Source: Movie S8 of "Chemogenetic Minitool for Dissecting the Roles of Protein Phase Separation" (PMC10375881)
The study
The authors build drug-controlled protein pairs carrying multivalent tags to manipulate protein phase separation in living cells without changing protein levels or introducing mutations. Here they apply them to two stress granule proteins, G3BP1 and FUS, with no stress stimulus such as arsenite.

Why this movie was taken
HEK293 cells express SparkDrop-Frb (CEL-Frb-EGFP-HOTag3 plus ZIF-EGFP-HOTag6), FKBP-IFP2-G3BP1 and FUS-mKO3. They were preincubated with 1 µM lenalidomide for 30 min to preform EGFP droplets carrying Frb; 30 nM rapamycin, which makes FKBP and Frb bind, was then added. Four panels, left to right: green (EGFP, SparkDrop-Frb), blue (taken to be near-infrared IFP2, G3BP1, in false colour), red (mKO3, FUS) and their merge. The blue assignment is inferred, as the panels are unlabelled. The printed clock runs from 0.0 to 32.0 min over 65 frames, about 0.5 min apart; 0.0 is probably close to rapamycin addition, but this is not stated. No scale bar is visible.

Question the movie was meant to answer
Does the distribution of G3BP1 or of FUS change after rapamycin, and if so when, and where relative to the green droplets?

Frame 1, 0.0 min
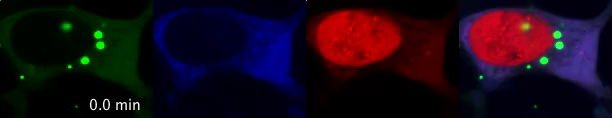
The cell is at its starting point: synthetic droplets are assembled, but neither stress granule protein has visibly joined them. Lenalidomide bridges CEL to ZIF, and the HOTag3 and HOTag6 multimers they carry turn that pairing into a multivalent network that condenses. SparkDrop-Frb accordingly forms several bright round droplets in the cytoplasm, the largest beside the nucleus, while a dilute EGFP pool remains around them. A fuzzier EGFP focus lies within the nuclear outline; whether it is a nuclear condensate or something above or below the nucleus cannot be told from one plane.

G3BP1 is known from other work to be an RNA-binding scaffold that nucleates stress granules when stress releases mRNA from ribosomes. Here, unstressed, it is spread through the cytoplasm, excluded from the nucleus, and not evidently enriched at the droplets. FUS, an RNA-binding protein normally held in the nucleus by transportin-dependent import, fills the nucleoplasm, with darker patches that are probably nucleoli and small brighter specks. Its cytoplasmic pool is faint, with an occasional speck away from the droplets.

Rapamycin should tether FKBP-G3BP1 to droplet Frb. FUS has no such tag, so any FUS arriving there would have to come indirectly, perhaps through G3BP1 or shared RNA.

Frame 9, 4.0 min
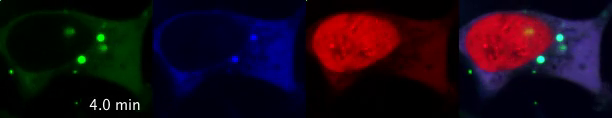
Rapamycin has begun linking FKBP-G3BP1 to the Frb on the preformed droplets, so the droplets now collect G3BP1 from the cytoplasm. G3BP1 stays diffuse through 2.0 min, appears faintly at two large droplets beside the nucleus at 2.5 min, and is distinctly concentrated in both by 4.0 min. The lag probably reflects rapamycin entering the cell and enough FKBP-rapamycin-Frb complexes accumulating to stand out above the cytoplasmic pool, which remains large. Because G3BP1 appears exactly where EGFP droplets already sat, this is recruitment to an existing scaffold, not formation of new granules elsewhere.

FUS has not followed: it remains mainly nuclear, with no visible spot at either G3BP1-loaded droplet. Early G3BP1 loading is therefore not yet sufficient to enrich FUS detectably.

The third large droplet lies against its neighbour from 0.5 to 2.0 min without fusing. In the study's Movie S6, SparkDrop droplets merge and round up once they meet, so these two probably overlap at different depths or meet without opening a bridge. The third droplet then dims and blurs, more likely leaving the focal plane than dissolving, so its G3BP1 content cannot be judged.

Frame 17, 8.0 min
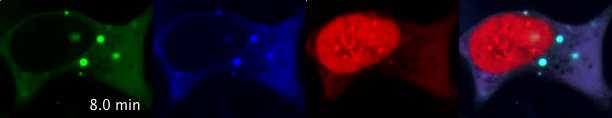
Rapamycin-driven G3BP1 capture now extends across the droplet population, and FUS begins to follow at two droplets. The third droplet returns to focus, supporting a focal shift rather than dissolution, and moves away from its neighbour into the cytoplasm without fusing. G3BP1 is visible in it from 4.5 to 5.5 min and strong by 7.0; the slight dimming at 8.0 min is probably focus again. A small droplet in the thin cytoplasm along the nuclear edge also carries G3BP1, as does another near the far cell edge at 7.5 min. The remaining diffuse pool suggests that capture is incomplete.

The EGFP focus within the nuclear outline gains G3BP1 from about 5 min. Its EGFP does not brighten meanwhile, so this is capture rather than refocusing. Because G3BP1 is otherwise excluded from the nucleus, this focus may be a cytoplasmic droplet above or below it, though trapping of trace nuclear G3BP1 is possible.

FUS has no rapamycin-binding tag, yet a faint spot travels with the third droplet from about 6.0 to 6.5 min, and another emerges in the largest droplet at 7.0 to 7.5 min, reaching about 2.4 times the surrounding cytoplasm by 8.0. Both droplets were as bright in EGFP at the start without such spots, which argues against bleed-through. FUS trails G3BP1 in each, fitting indirect recruitment. Brighter cytoplasmic specks away from droplets are transient, and FUS stays overwhelmingly nuclear.

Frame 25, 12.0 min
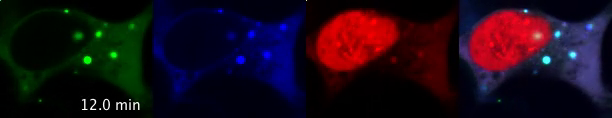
FUS keeps accumulating in the G3BP1-loaded droplets, although it carries no tag that rapamycin can bind. In the largest droplet its spot grows from about 2.2 to 3 times the surrounding cytoplasm by 10.0 min and then holds. In the mobile third droplet it comes and goes with the EGFP, weak at 9.5 and 10.5 min when the droplet is blurred and clear at 10.0, 11.5 and 12.0, so focus rather than FUS exchange probably sets the flicker.

The delay behind G3BP1 fits indirect recruitment, perhaps through concentrated G3BP1, its bound RNA or other partners. Fixed EGFP bleed-through is unlikely, because bright droplets lacked such spots earlier. The small cytoplasmic FUS pool is a plausible source; nuclear FUS shows no clear depletion, and its bright specks persist.

G3BP1 also keeps accumulating. Its signal is already at the display maximum in the centre of the largest droplet, but the G3BP1-rich area widens while the EGFP area does not, and the focus within the nuclear outline strengthens. The small droplet near the far cell edge sharpens at 11.5 min, carrying both G3BP1 and a faint FUS spot, probably because it has moved into focus.

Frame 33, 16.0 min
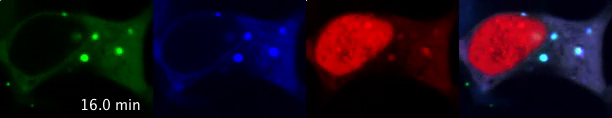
FUS is now accumulating more convincingly in droplets already loaded with G3BP1. The spot at the largest droplet persists throughout, and a fainter one becomes clear at its neighbour beside the nucleus around 13.5 to 14.0 min. The mobile third droplet blurs in EGFP from 12.5 min and sharpens again at 15.0, when its FUS is only slightly above that at 12.0. Between 15.0 and 16.0 min FUS then rises by roughly 40% while EGFP is equally bright at both times, making it the brightest cytoplasmic FUS spot. Refocusing explains the return, but probably not all of this later gain. The small far-edge droplet also holds a faint FUS spot at 16.0 min.

With no rapamycin-binding tag on FUS, the repeated colocalisation strengthens the case for indirect recruitment, probably through concentrated G3BP1 and associated RNA or proteins. Most FUS remains nuclear, so only a small fraction has moved.

The focus within the nuclear outline loses about half of its EGFP and a smaller share of its G3BP1, more likely by drifting out of plane than by releasing protein. Its G3BP1 relative to EGFP is now higher than before, which suggests that capture there has continued despite the drift.

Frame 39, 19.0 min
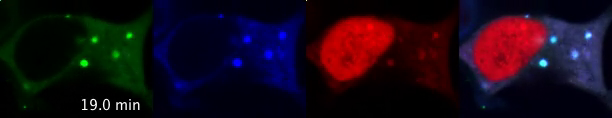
FUS recruitment strengthens in the small G3BP1-loaded droplet near the far cell edge. This droplet fades from view around 16.5 to 17.0 min, returns by 17.5 min with strong EGFP, G3BP1 and a FUS spot, and by 18.5 to 19.0 min holds more FUS than in its earlier sharp views. Its disappearance and return are probably focal, and it carried a fainter FUS spot before, so its FUS did not first enter now.

The mobile third droplet loses about a third of its FUS signal after 16.5 min, and its EGFP weakens as well, while G3BP1 stays near the display maximum, where a moderate loss would not show. Axial drift explains this better than selective FUS release. By 18.5 to 19.0 min a faint FUS speck also lies beside it without an equally bright EGFP droplet, so not every cytoplasmic FUS speck is bound to a large droplet.

The largest droplet, which stays in focus, keeps its G3BP1 and a roughly steady FUS spot, about three to four times the surrounding cytoplasm but well below the nucleus, suggesting slow or limited indirect enrichment. The nucleus shifts and changes outline slightly but retains most of its FUS.

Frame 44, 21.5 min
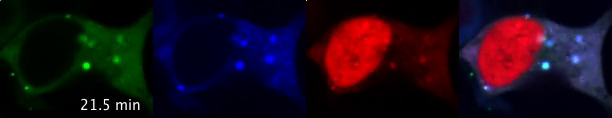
FUS now appears in a further G3BP1-loaded droplet, in the thin cytoplasm at the tapered end of the nucleus, away from the main cluster. Its EGFP and G3BP1 sharpen as a FUS spot emerges at 20.5 min, peaks at 21.0 and weakens by 21.5. Focus may set that timing, but FUS enrichment is evidently not confined to one cytoplasmic region.

The mobile third droplet holds a clear FUS spot, coincident with EGFP and G3BP1, at 19.5 min; FUS and EGFP then fade together, as they do in the far-edge droplet. Axial drift probably explains much of this, while G3BP1 remains conspicuous. The largest droplet keeps its weak FUS spot, so FUS enrichment still looks modest beside G3BP1 capture.

As the nuclear margin shifts, the focus formerly within its outline comes to lie at the nucleus-cytoplasm border, carrying EGFP and G3BP1. This favours a cytoplasmic droplet overlying or indenting the nucleus over a nuclear condensate. Nuclear FUS shows no evident depletion.

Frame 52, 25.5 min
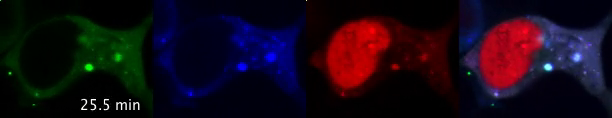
G3BP1 and FUS now gather in many smaller cytoplasmic foci as well as in the large droplets. These foci become conspicuous from 22.0 to 23.0 min and by 25.5 min pepper the cytoplasm beside the nucleus. Fine EGFP specks multiply at the same time, and about three quarters of the FUS foci sit on a local EGFP rise, where chance would give about a tenth. Small SparkDrop clusters loaded with G3BP1 and FUS therefore seem more likely than scaffold-free granules, although scaffold joining new G3BP1 assemblies would look alike. A focal shift may contribute, since the neighbouring droplets at the nuclear edge blur meanwhile.

The largest droplet's FUS spot strengthens at 25.0 to 25.5 min, from about 3.5 to 5 times the surrounding cytoplasm, supporting continued indirect enrichment. The mobile third droplet keeps strong G3BP1, while its FUS peaks at 24.5 min and dips by 25.5 together with EGFP, probably through focus. The droplet at the tapered end of the nucleus keeps G3BP1 and FUS as its EGFP dims somewhat.

The nucleus bends from an oval into a kidney shape, with a crease flanked by bright FUS, probably a nuclear envelope fold with FUS-rich nucleoplasm beside it. The cytoplasm beside it also begins to narrow, so a change in cell shape may be deforming the nucleus. Most FUS stays nuclear, so nothing here links the bending to FUS export.

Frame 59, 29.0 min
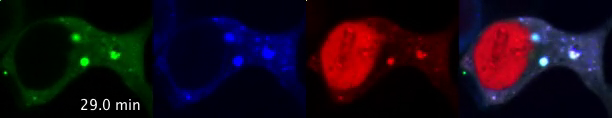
FUS keeps concentrating in the G3BP1-loaded droplets, now more strongly. The largest droplet stays round while its FUS climbs through 26.0 to 27.5 min to roughly 5 to 6.5 times the surrounding cytoplasm. The mobile third droplet dims at 26.0 min, recovers by 27.0, and at 28.0 to 28.5 min holds the brightest cytoplasmic FUS, with strong EGFP and G3BP1. By 29.0 min it is lobed rather than round, which suggests small FUS- and G3BP1-containing assemblies are docking without fully coalescing, though unresolved adjacent droplets would look alike.

A droplet at the nuclear edge sharpens at 28.5 min, rich in EGFP and G3BP1 but with little distinct FUS. By position it is more likely the focus once seen within the nuclear outline than its former neighbour, whose weaker G3BP1 haze lies just beside it, but the two cannot be told apart with certainty. Its lack of a sharp FUS spot again argues against simple EGFP bleed-through. Droplets may differ in RNA or partner proteins, although nuclear haze could hide a weak spot.

Small G3BP1 puncta persist, many with FUS and fine EGFP specks. The cytoplasm beside the nucleus keeps narrowing, so part of the crowding of foci may come from cell shape. The nucleus loses its kidney outline as one lobe fades, probably through rotation or a focal shift, which also clarifies the nucleolus-like dark regions. Nuclear FUS remains abundant.

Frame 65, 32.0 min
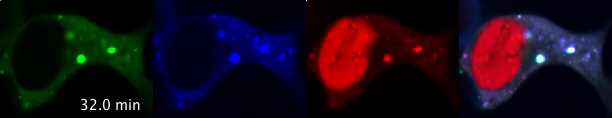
The system ends with FUS still concentrated in several G3BP1-loaded droplets, without a clear further rise. The largest droplet keeps strong G3BP1 and a compact FUS spot, about 5 to 6 times the surrounding cytoplasm. The mobile third droplet, about four times its surroundings in FUS, changes from lobed to a smoother oval in EGFP and FUS between 30.5 and 32.0 min. Its docked parts may be slowly coalescing, in contrast to the prompt fusion of SparkDrop droplets in the study's Movie S6, but G3BP1 remains broader and irregular, so neighbouring assemblies persist or focus has shifted. The droplet at the tapered end of the nucleus keeps its FUS spot, clearest at 30.5 to 31.5 min.

The droplet at the nuclear edge loses EGFP and then G3BP1, probably by drifting out of plane, and still shows no distinct FUS.

The nucleus retains most FUS, and its crease persists beside a FUS-bright spot, supporting an envelope fold. Overall, G3BP1 arrived within minutes and FUS a few minutes later at the same sites, consistent with indirect recruitment, although this cell alone cannot exclude rapamycin-independent FUS accumulation.

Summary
Lenalidomide joins CEL to ZIF, and the attached HOTag multimers turn that pairing into a network that condenses into cytoplasmic EGFP droplets carrying Frb. At 0.0 min these droplets show no evident enrichment of G3BP1, which is diffuse and cytoplasmic, or of FUS, which is mainly nuclear. Rapamycin should then tether FKBP-G3BP1 to Frb. G3BP1 first appears faintly at preformed droplets at 2.5 min, is distinct by 4.0 min and is present in several by 8.0 min.

FUS has no rapamycin-binding tag and follows later. Faint spots emerge in the mobile third droplet at 6.0 to 6.5 min and in the largest at 7.0 to 7.5. In the largest, FUS is about 2.4 times the surrounding cytoplasm at 8.0 min, 3 to 4 times from 10 to 24.5, and 5 to 6.5 times from 25.5 to the end. The far-edge droplet carries FUS at 11.5 and more at 19.0; the tapered-end droplet carries it from 20.5. From about 22 min, small foci containing G3BP1, FUS and often EGFP also populate the narrowing cytoplasm, while the nucleus keeps most FUS. Concentrated G3BP1 probably gathers FUS indirectly, through RNA or partner proteins. In other cells, light-induced G3BP1 granules also recruit FUS and poly(A) RNA (PMC6426440). Focus drift and display saturation of EGFP and G3BP1 limit brightness comparisons.

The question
Both distributions change, but the movie answers the question only partly. G3BP1 clearly moves from diffuse cytoplasm into preformed EGFP droplets: not enriched at 0.0 min, faint at 2.5, distinct at 4.0 and in several droplets by 8.0. FUS joins the same droplets about 2 to 5 min after G3BP1 first shows there: detectable from 6.0 to 7.5 min, clearer by 10 to 16, in more droplets by 21, and stronger after 25. Most FUS stays nuclear. The order, and the absence of FUS spots in equally bright EGFP droplets at the start, support indirect recruitment but do not prove G3BP1 causes it. This is one cell in one plane, without a rapamycin-free or untagged-G3BP1 control, and with inferred channel identity and uncertain drug timing.

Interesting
1. Small foci multiply from about 22 min in G3BP1, FUS and EGFP together. Small SparkDrop clusters are probably loading, though scaffold-loaded G3BP1 may also seed stress-granule-like assemblies. Rapamycin's inhibition of mTORC1 could contribute by altering translation, and narrowing of the cytoplasm or a focal shift could bring foci into view. The foci are clear; their origin is uncertain. Tests: a non-immunosuppressive rapalog with a matching Frb mutant, staining for poly(A) RNA and TIA1, and volumetric imaging.

2. FUS enters droplets although wild-type FUS stayed nuclear and out of arsenite-induced stress granules in HEK293 cells (PMC3766239). Tethering may concentrate G3BP1 more than stress does, or mKO3-FUS expression may enlarge the cytoplasmic pool. Confidence is moderate. Tests: endogenous FUS staining, RNA-binding mutants of FUS or G3BP1, and a rapamycin-recruited protein that binds no RNA.

3. The mobile droplet is lobed by 29 min, then smoother in EGFP and FUS by 32.0, while G3BP1 stays irregular; SparkDrop droplets in the study's Movie S6 fuse promptly. G3BP1 and RNA may slow coalescence or form a distinct phase. Confidence is low, because adjacent droplets are poorly resolved. Tests: super-resolution imaging, FRAP of each component, and 1,6-hexanediol or RNase in permeabilised cells.

